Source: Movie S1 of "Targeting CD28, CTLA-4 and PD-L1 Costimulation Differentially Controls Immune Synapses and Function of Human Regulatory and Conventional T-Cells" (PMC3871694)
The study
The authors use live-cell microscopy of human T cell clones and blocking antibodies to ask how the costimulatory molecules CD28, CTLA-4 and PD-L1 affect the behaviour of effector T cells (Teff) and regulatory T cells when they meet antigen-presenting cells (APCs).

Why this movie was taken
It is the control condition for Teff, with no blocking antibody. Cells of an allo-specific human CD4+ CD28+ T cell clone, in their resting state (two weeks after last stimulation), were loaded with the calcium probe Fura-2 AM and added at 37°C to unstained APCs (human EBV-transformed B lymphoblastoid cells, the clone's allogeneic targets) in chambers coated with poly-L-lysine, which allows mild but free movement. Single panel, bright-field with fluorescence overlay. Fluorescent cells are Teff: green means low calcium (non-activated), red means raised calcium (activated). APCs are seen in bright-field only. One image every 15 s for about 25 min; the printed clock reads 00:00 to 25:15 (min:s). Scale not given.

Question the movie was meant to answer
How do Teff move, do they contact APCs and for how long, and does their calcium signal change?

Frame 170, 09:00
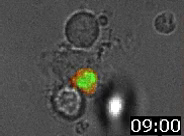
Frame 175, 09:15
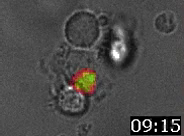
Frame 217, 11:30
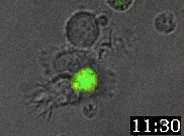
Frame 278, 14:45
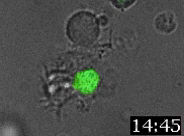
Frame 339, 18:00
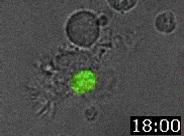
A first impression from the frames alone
Calcium pulses shorter than 30 s follow a 90 s rest. Seen: the ratio alternates between images (up at 13:30, low 13:45, up 14:00, low 14:15, up 14:30, low 14:45, then an isolated pulse at 15:30), unlike the earlier bursts lasting a minute or more. The cell barely moves, so motion between exposures is a poor explanation. Inference: this may be a separate fast signalling mode set by store, Orai and pump feedback, or by intermittent TCR engagement. At one image per 15 s, the near-regular 30 s alternation could be an aliased faster rhythm.

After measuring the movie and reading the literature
Brief calcium pulses in one engaged T cell
After a quiet spell of about a minute and a half, one T cell attached to B cells gave four brief whole-cell calcium pulses, three of them 30 s apart, which is real in the pixels but fits known calcium oscillation in such cells and does not show a separate fast mode.

What could not be tested comes first: the movie holds a colour display, not the two Fura-2 channels, and one image per 15 s. Cause and mechanism are therefore open, and the pulses concern one cell.

The observation itself holds, four of four pulses. The Teff, already attached to one B cell with a second, motile one against it, was quiet from 11:45 to 13:15. It then turned orange in single images at 13:30, 14:00, 14:30 and 15:30. The hue index rises 44-70 degrees from a rest with scatter under 5. Centre and rim change together while the cell moves less than 2 pixels, so motion between exposures is unlikely. A second Teff at the top edge stays green on three of the four pulses; at 13:30 it shifts but is dim, and another Teff at the right edge stays green. A field-wide fault is unlikely, not excluded.

The reading as a separate fast mode is not supported. Brief and broad pulses interleave: brief at 8:30, broad again at 16:15 and 19:00. Three pulses 30 s apart arise in 6-31% of shuffled or phase-randomised traces, and the strongest period after 11:30 is about 140 s. Against me, two of those tests are near the usual limit, and at the strictest cut 7 of 8 late runs last one image versus 1 of 6 early ones. At a looser cut this fades (5 of 9 versus 1 of 4). Thirty seconds is also the shortest period that this sampling can show.

In the other movies, one more activated cell, the Treg in S5, gave 7 single-image pulses. The S2 cell was flat, and S3 flat apart from one early excursion. S4 and S6 cannot serve as controls, because the tracker changed cells. Two activated cells are too few to tie pulses to activation in general. Movement of the second B cell did not follow the ratio.

The paper counts such peaks (0.36 per min) and plots a control cell with narrow and broad ones in Fig. 4A, without discussing rhythm in the passages read. The nearest published case is PMC7084896: T cells joined to B cells, Fura-2 every 2 s, 0.036 Hz, about 28 s. Brief pulses also occur in human T cells without antigen (PMC5747518).

I conclude (about 75%) that this is ordinary, irregular calcium oscillation, undersampled. What is left as new is one example in a human allo-specific clone. Faster two-channel imaging of many conjugates would decide whether pulses truly shorten late in contact.

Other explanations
1. Aliased faster rhythm (about 10%): 30 s is the shortest period this sampling can show, so not excluded; no positive evidence. 2. Timing set by the second, motile APC (about 8%, may overlap with the best explanation): seen, it touches the Teff and moves; tested, its bright-field change does not follow the ratio (whole r = -0.20, P = 0.22; strip next to the Teff r = -0.14, P = 0.63). True contact area under the overlay is untested. 3. Exposure or filter fault (about 5%): against, neighbour green on 3 of 4 pulses; for, shift of the dim top cell at 13:30 and no raw channels. 4. Motion or focus (about 3%): against, small displacement, core equals rim; for, weak sharpness correlation of 0.38, and a still-APC control region gave r = -0.29, P = 0.04 at one of three lags. 5. Separate fast mode (about 5%): for, shorter late runs at the strictest cut; against, interleaving and the chance tests.

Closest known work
PMC7084896 (opened, passages): nearest. Mouse D10 T cells with CH12 B cells, Fura-2 every 2 s; 13 of 17 conjugated versus 6 of 20 lone cells oscillate, at 0.036 Hz (about 28 s). Same: T-B contact, dye, period near 30 s. Differs: mouse line, properly sampled, no quiet spell or change after long bursts mentioned in the passages read. Left as new: only one example in a human allo-specific clone. PMC10641176 (opened, passages): Jurkat with anti-CD3; slow oscillations, and bursts of faster ones when entry is reduced. PMC5747524 (opened, passages): T cells on anti-CD3/28, oscillations of varied frequency and duration. PMC5747518 (opened, passages): brief and sustained Ca2+ signals in human T cells in microchannels without antigen, so brief pulses are not specific to contact. PMC3784497 (abstract only): diverse single T cell responses.

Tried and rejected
Repeated or dropped images (none). Background flicker (r = -0.08). Brightness as a stand-in for a raw channel (tied to hue). Pulses shared with the top-edge cell (r = 0.16 over 30 images). Second-APC movement as pacemaker (no correlation). Match with Fig. 4A (inconclusive). My first use of S6 as a full flat control and of S3 as wholly flat: withdrawn.

